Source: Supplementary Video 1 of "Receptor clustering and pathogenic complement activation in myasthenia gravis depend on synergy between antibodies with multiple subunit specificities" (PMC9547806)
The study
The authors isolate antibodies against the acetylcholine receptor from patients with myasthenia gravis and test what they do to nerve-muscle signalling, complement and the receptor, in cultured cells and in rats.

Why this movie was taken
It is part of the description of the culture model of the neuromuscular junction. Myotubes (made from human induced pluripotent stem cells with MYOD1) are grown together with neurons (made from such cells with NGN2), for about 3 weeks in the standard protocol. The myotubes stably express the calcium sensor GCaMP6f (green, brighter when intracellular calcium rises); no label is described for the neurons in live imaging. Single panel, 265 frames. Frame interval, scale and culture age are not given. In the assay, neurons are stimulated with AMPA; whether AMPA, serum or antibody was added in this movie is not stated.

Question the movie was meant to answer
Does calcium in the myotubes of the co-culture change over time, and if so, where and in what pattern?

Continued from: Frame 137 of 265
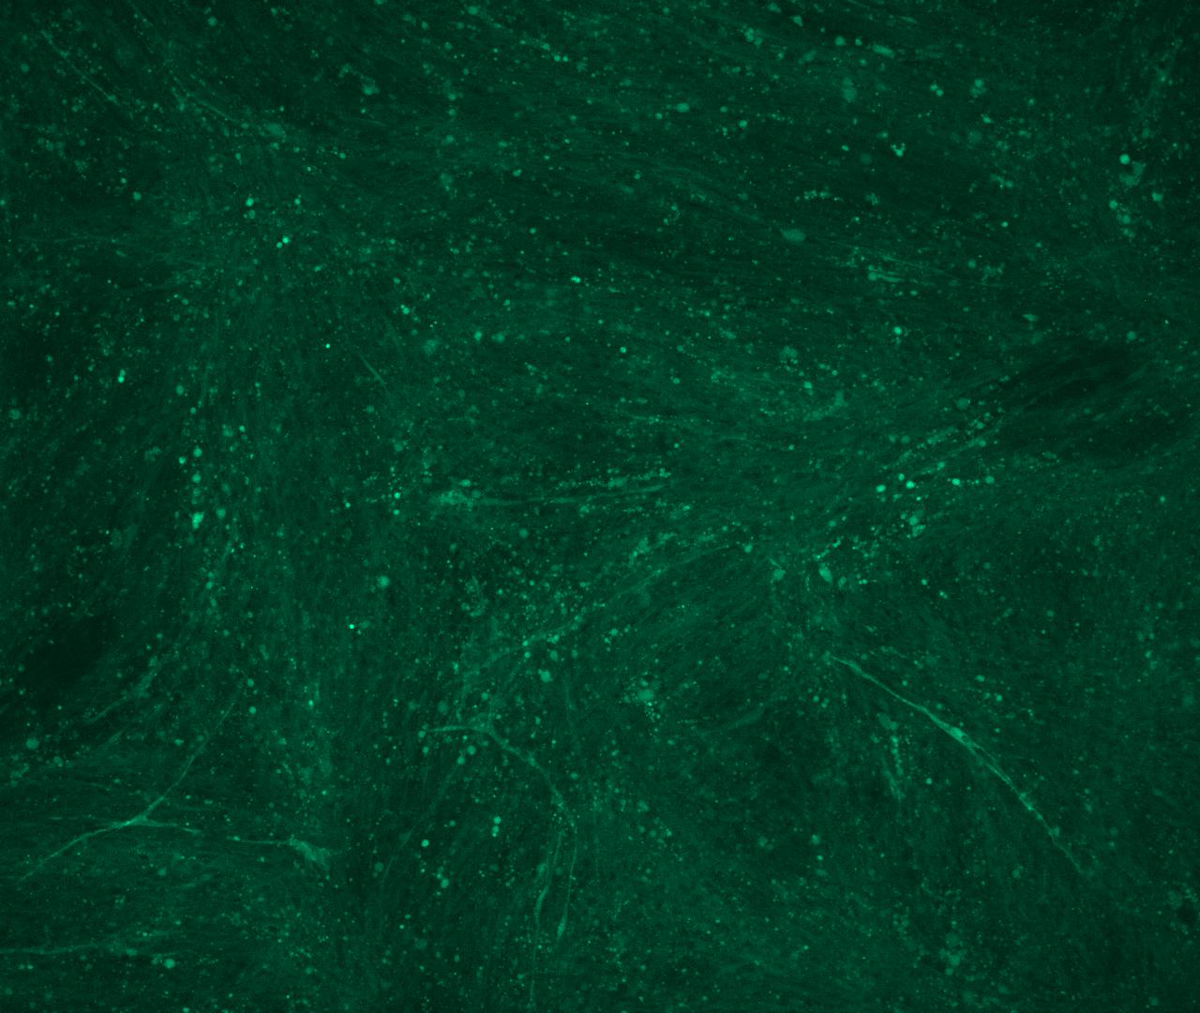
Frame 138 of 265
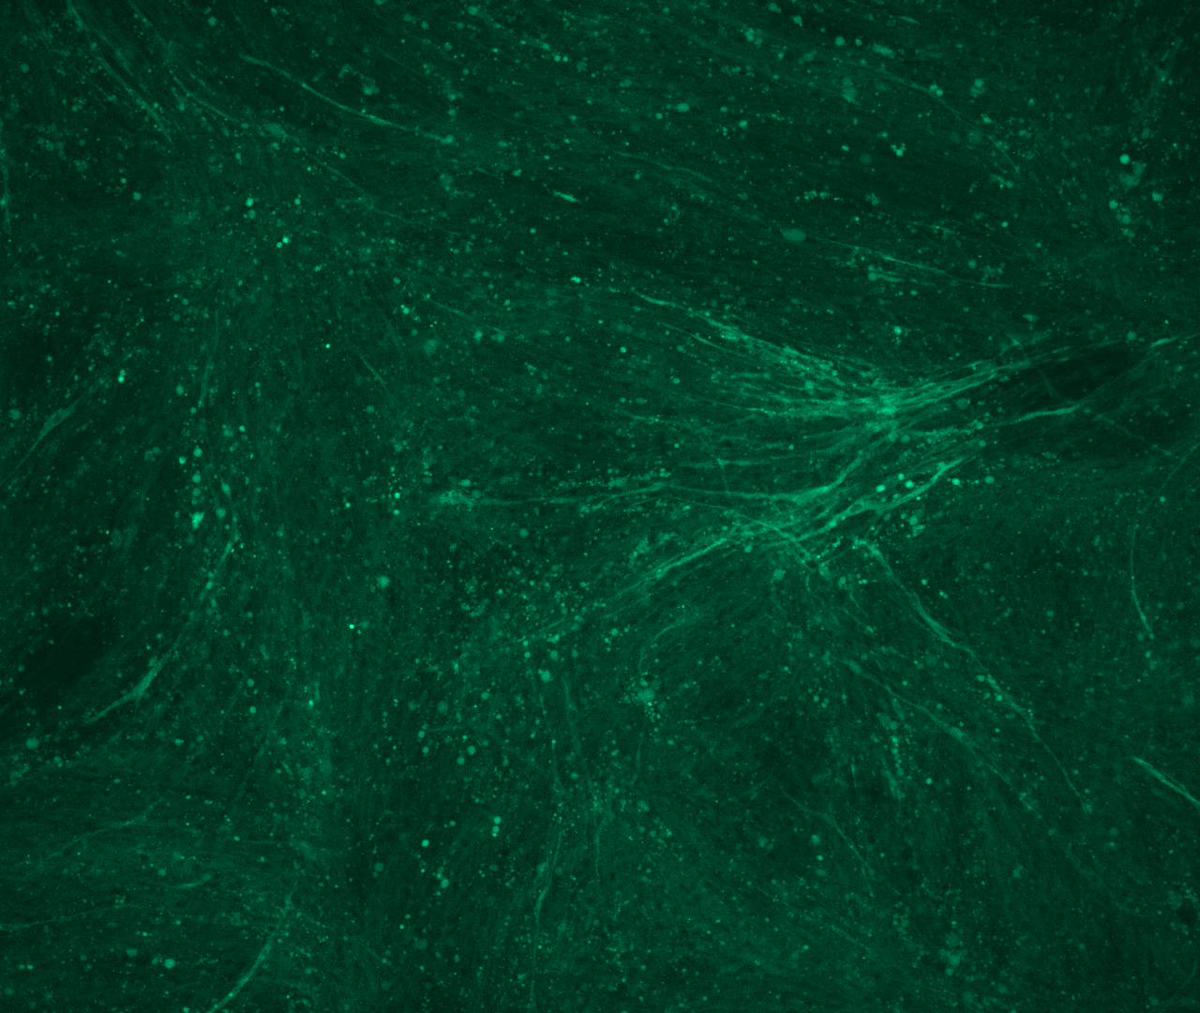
Dozens of myotubes converging on the right-hand knot have released calcium together within one frame interval, in a group response as strong as the one at 84. GCaMP6f rises along whole fibres, both in the fan on the central side and in the strands continuing toward the margin. Many separate cells are therefore involved, not branches of one myotube. After 16, 46, 84 and 100 this is the fifth group rise at the knot, largely in the same fibres, and the uneven spacing supports recurrent recruitment without a regular pacemaker.

Isolated fibres far away also light: one in the upper bundle, one beside the vertical bundle and others near the margins. Coupling between touching myotubes could explain the knot but hardly these. Scattered firing goes on all the time, however, and is only somewhat denser than usual here, so coincidence is as plausible as a partial neuronal burst. The vertical bundle stays mostly quiet, arguing against a uniform agonist.

Meanwhile the long fibre below the knot and the branched lower-left cells have largely cleared their calcium, so they follow separate timing.

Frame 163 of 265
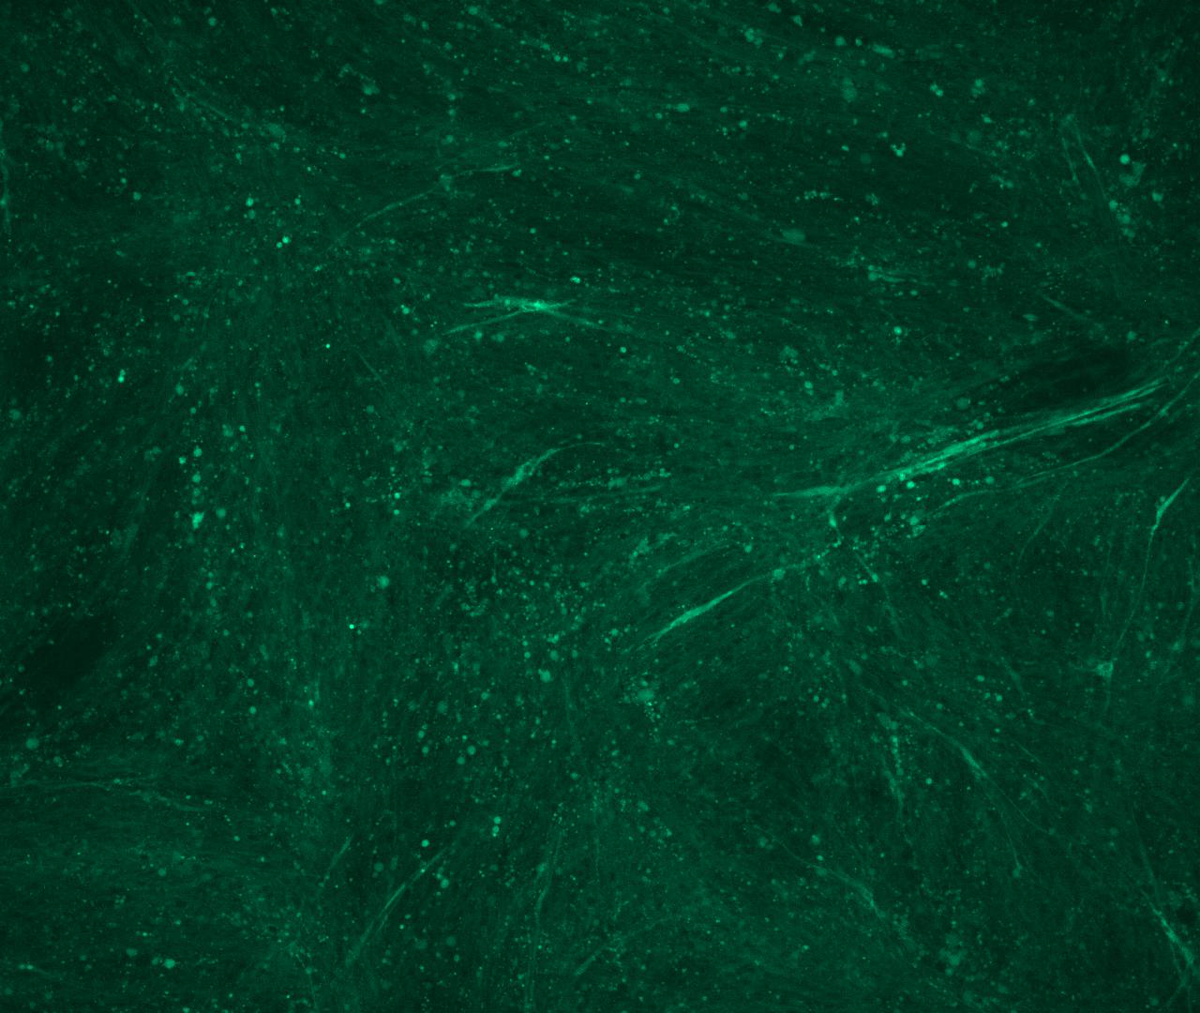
The myotubes that released calcium together at the knot have cleared it by frame 142, and the culture drifts through sparse firing to near silence before activity picks up again. At 142 a long fibre in the quiet upper region and a spindle-shaped cell below the knot light strongly; only a faint remnant of the spindle cell's signal is left at 146. Few cells are active at 151, and almost none at 155, which speaks against continuous drive from a lingering agonist.

By 163 a parallel bundle running from the knot toward the margin is raised, along with branched and spindle-shaped cells scattered through the centre and margins. Neighbours in the bundle may share an axon or be coupled. The distant cells are no more numerous than in ordinary frames, so independent intrinsic firing can explain them.

The fan that dominated at 138 is still mostly dark, with only faint strands rising. Either the bundle is a separately recruited set or it is leading the rest of the knot.

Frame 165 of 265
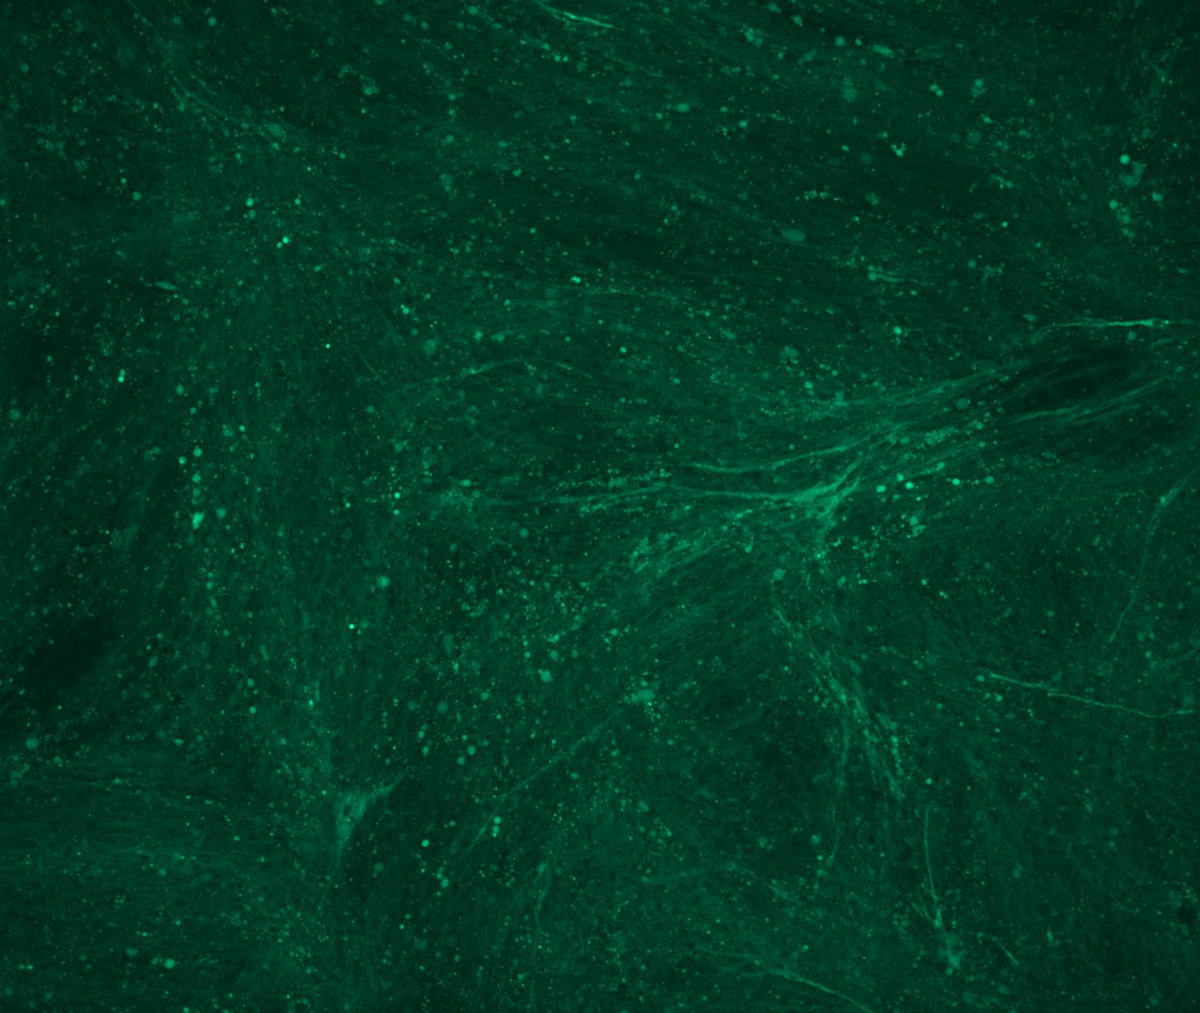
The myotubes at the right-hand knot fire another group calcium release, and it is brief. At frame 163 the parallel bundle toward the margin is raised while the fan has barely begun. One frame later the fan on the central side, the knot itself and a strand descending below it light together, and the bundle peaks with them. By 165 all have lost much of their signal, so sarcoplasmic reticulum release has stopped or been overtaken by reuptake, though the knot and descending strand stay somewhat raised.

The bundle therefore leads and the fan follows within about one frame, as parts of one event in largely the same fibres as before. Excitation could have passed from bundle to fan through coupled fibres, or one axonal network could have fired with different delays. Two frames cannot show a wave.

The upper-left hub and vertical bundle barely respond, so drive is local. Elsewhere, the spindle-shaped cell below the knot is dark by 164, and a branched cell at the vertical bundle's foot and a thin fibre near the margin newly light at 165.

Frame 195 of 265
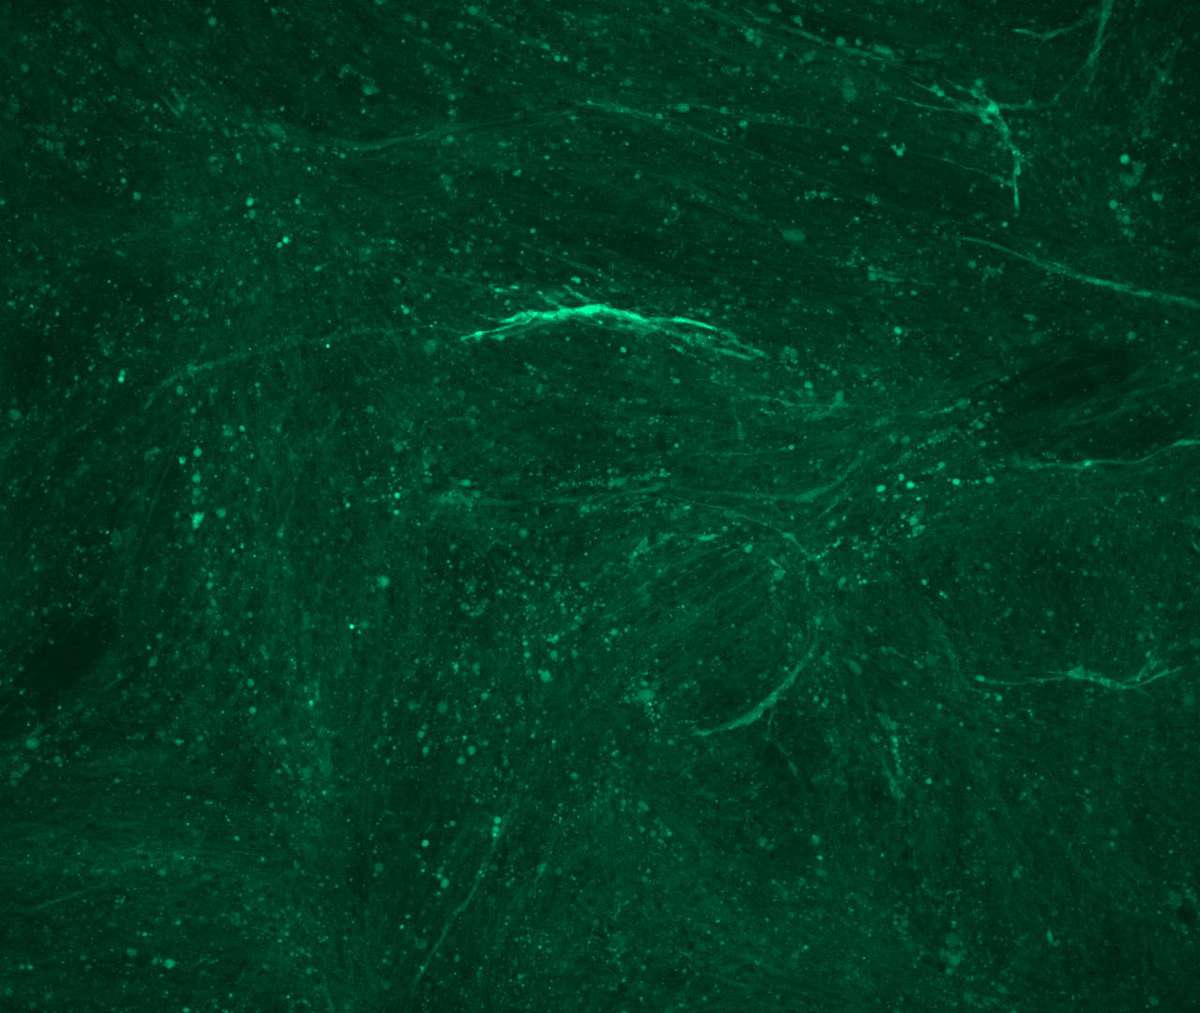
The knot's group release is fully cleared by frame 170, and part of the same fan fires again, weakly, at 171 and 172. So these myotubes can respond again within about eight frames, the shortest gap yet between group events at the knot apart from the shared release. Recruitment was partial, perhaps because some fibres were still refractory or the drive was weaker.

Otherwise firing is brief and shifts between places. A long fibre running from below the knot toward the lower margin lights at 170 and is dark by 175, when a different set, crossing just beneath the knot, is up; most of that set has faded by 180. At 185 a long fibre left of centre fires intensely, the one seen at 111, and by 190 nearly all cells are quiet.

By 195 a compact set of strands along the central arch is strongly raised, either a few adjacent fibres or one branched myotube. Branched cells and fibres in the quiet upper region and toward the near margin are also up, while the fan rises only faintly and the vertical bundle stays silent. Excitation through touching cells could explain the arch but not such scattered partners, which need a weak neuronal burst or coincident intrinsic firing.

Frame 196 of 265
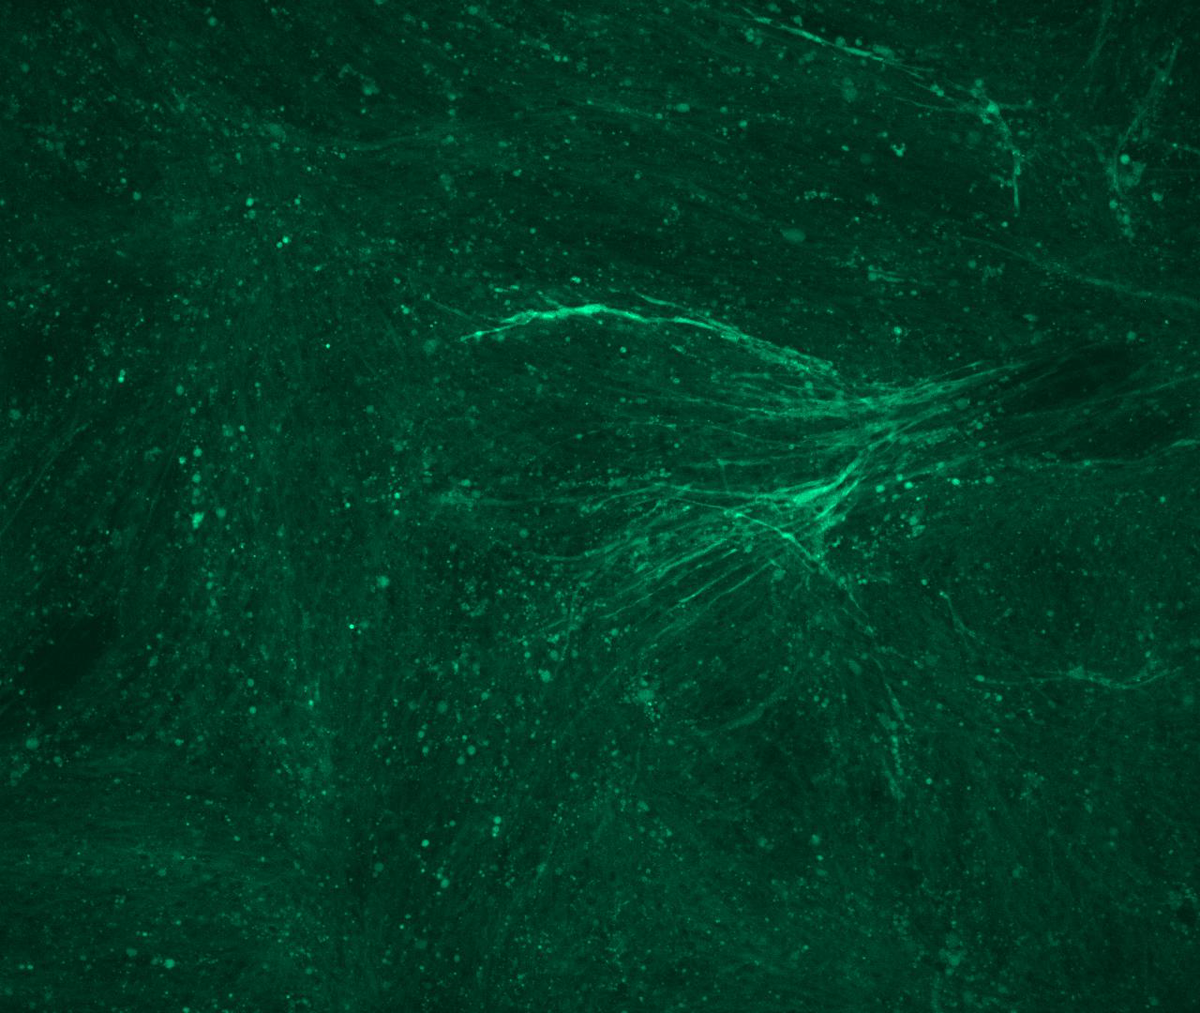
The myotubes converging on the right-hand knot release calcium together again, the eighth group event there after 16, 46, 84, 100, 138, 164 and the weak one at 172. Many separate fibres rise within one frame interval, both in the fan and in strands passing through the knot toward the margin. The faint fan signal at 195 was probably the onset. The pattern closely matches the earlier strong events, so the knot is a recurrent core of largely the same fibres, still without regular timing.

The arch stays raised, and its signal now extends toward the knot, through spread along the same cells or recruitment of neighbours. Scattered cells lit at 195, including the curved fibre below the knot and those near the margin, are already fading. Distant firing was dense at 195, but it was not unusually dense in the frame before most earlier group events, so these cells are probably coincidental partners rather than a warning of the burst. Coupling or a shared axon within the knot then explains the event more simply than a burst reaching the whole field. A fibre in the upper bundle also rises, while the vertical bundle stays silent, so drive remains regional.

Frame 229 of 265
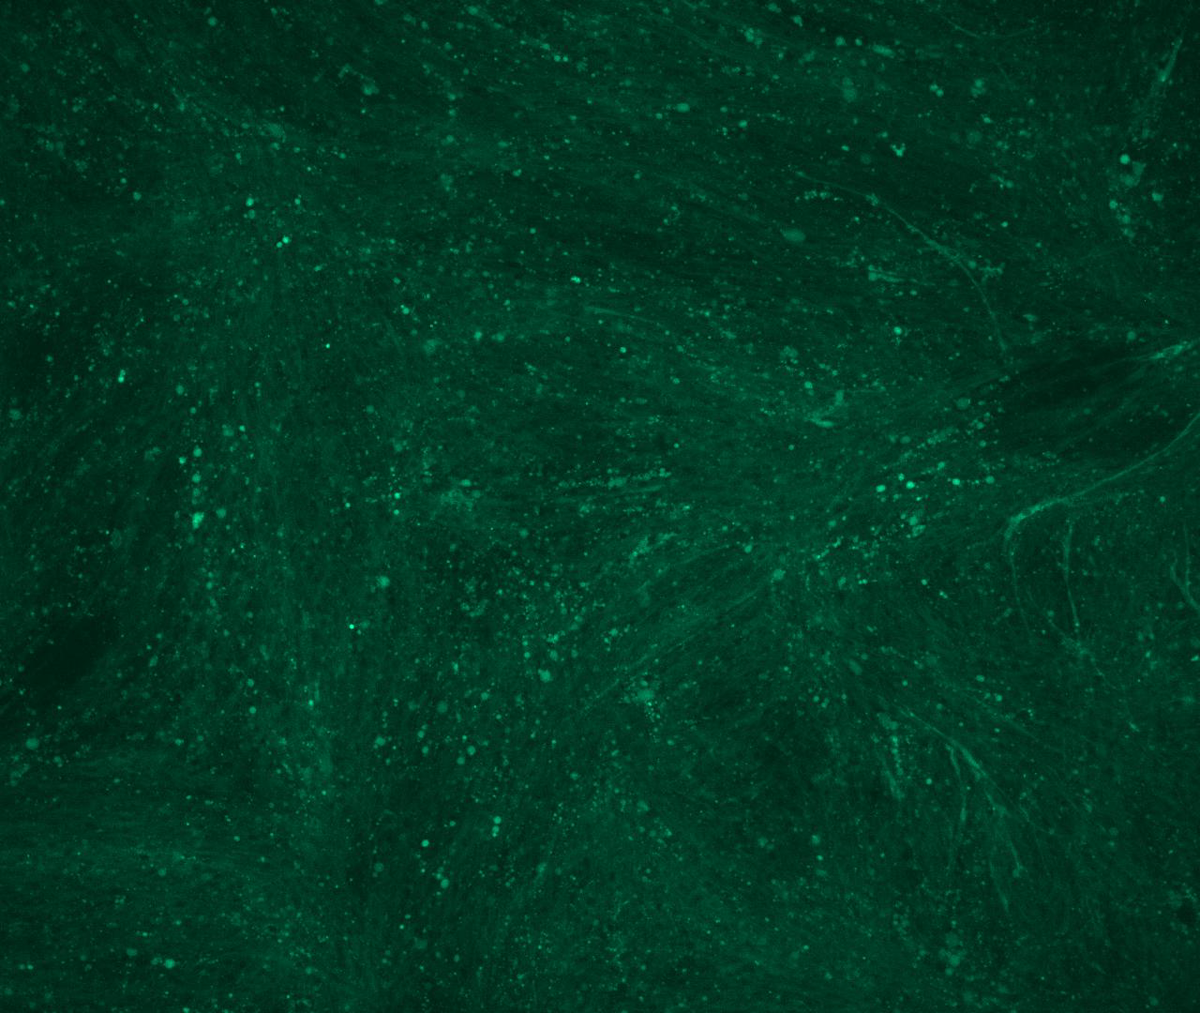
The myotubes at the knot and along the arch have cleared their shared calcium by frame 201, but the knot soon fires as a group again. Part of the fan rises weakly at 205 and 206, together with long fibres descending from the knot. A clearer release starts at 213 and peaks at 214, when strands across the fan and through the knot toward the margin light with looping fibres below the centre; most is gone by 216. Group events now come eight to ten frames apart but recruit fewer fibres than at 196, as if refilling or drive were incomplete.

Scattered cells fire between them: short spindle-shaped cells below the centre and knot at 201, and a curved fibre left of the vertical bundle at 207. At 222 and 223 parallel fibres in the quiet upper region fire together, in the same pattern as at 93, so the knot is not the only set that recurs. At 224 the arch lights again in the pattern of 195, this time without the fan, so the two can act separately.

By 229 only faint fibres near the margin and below the knot remain raised. Recurrent local sets fit shared axons or coupled muscle; single cells fit intrinsic excitability or sparse nerve input.

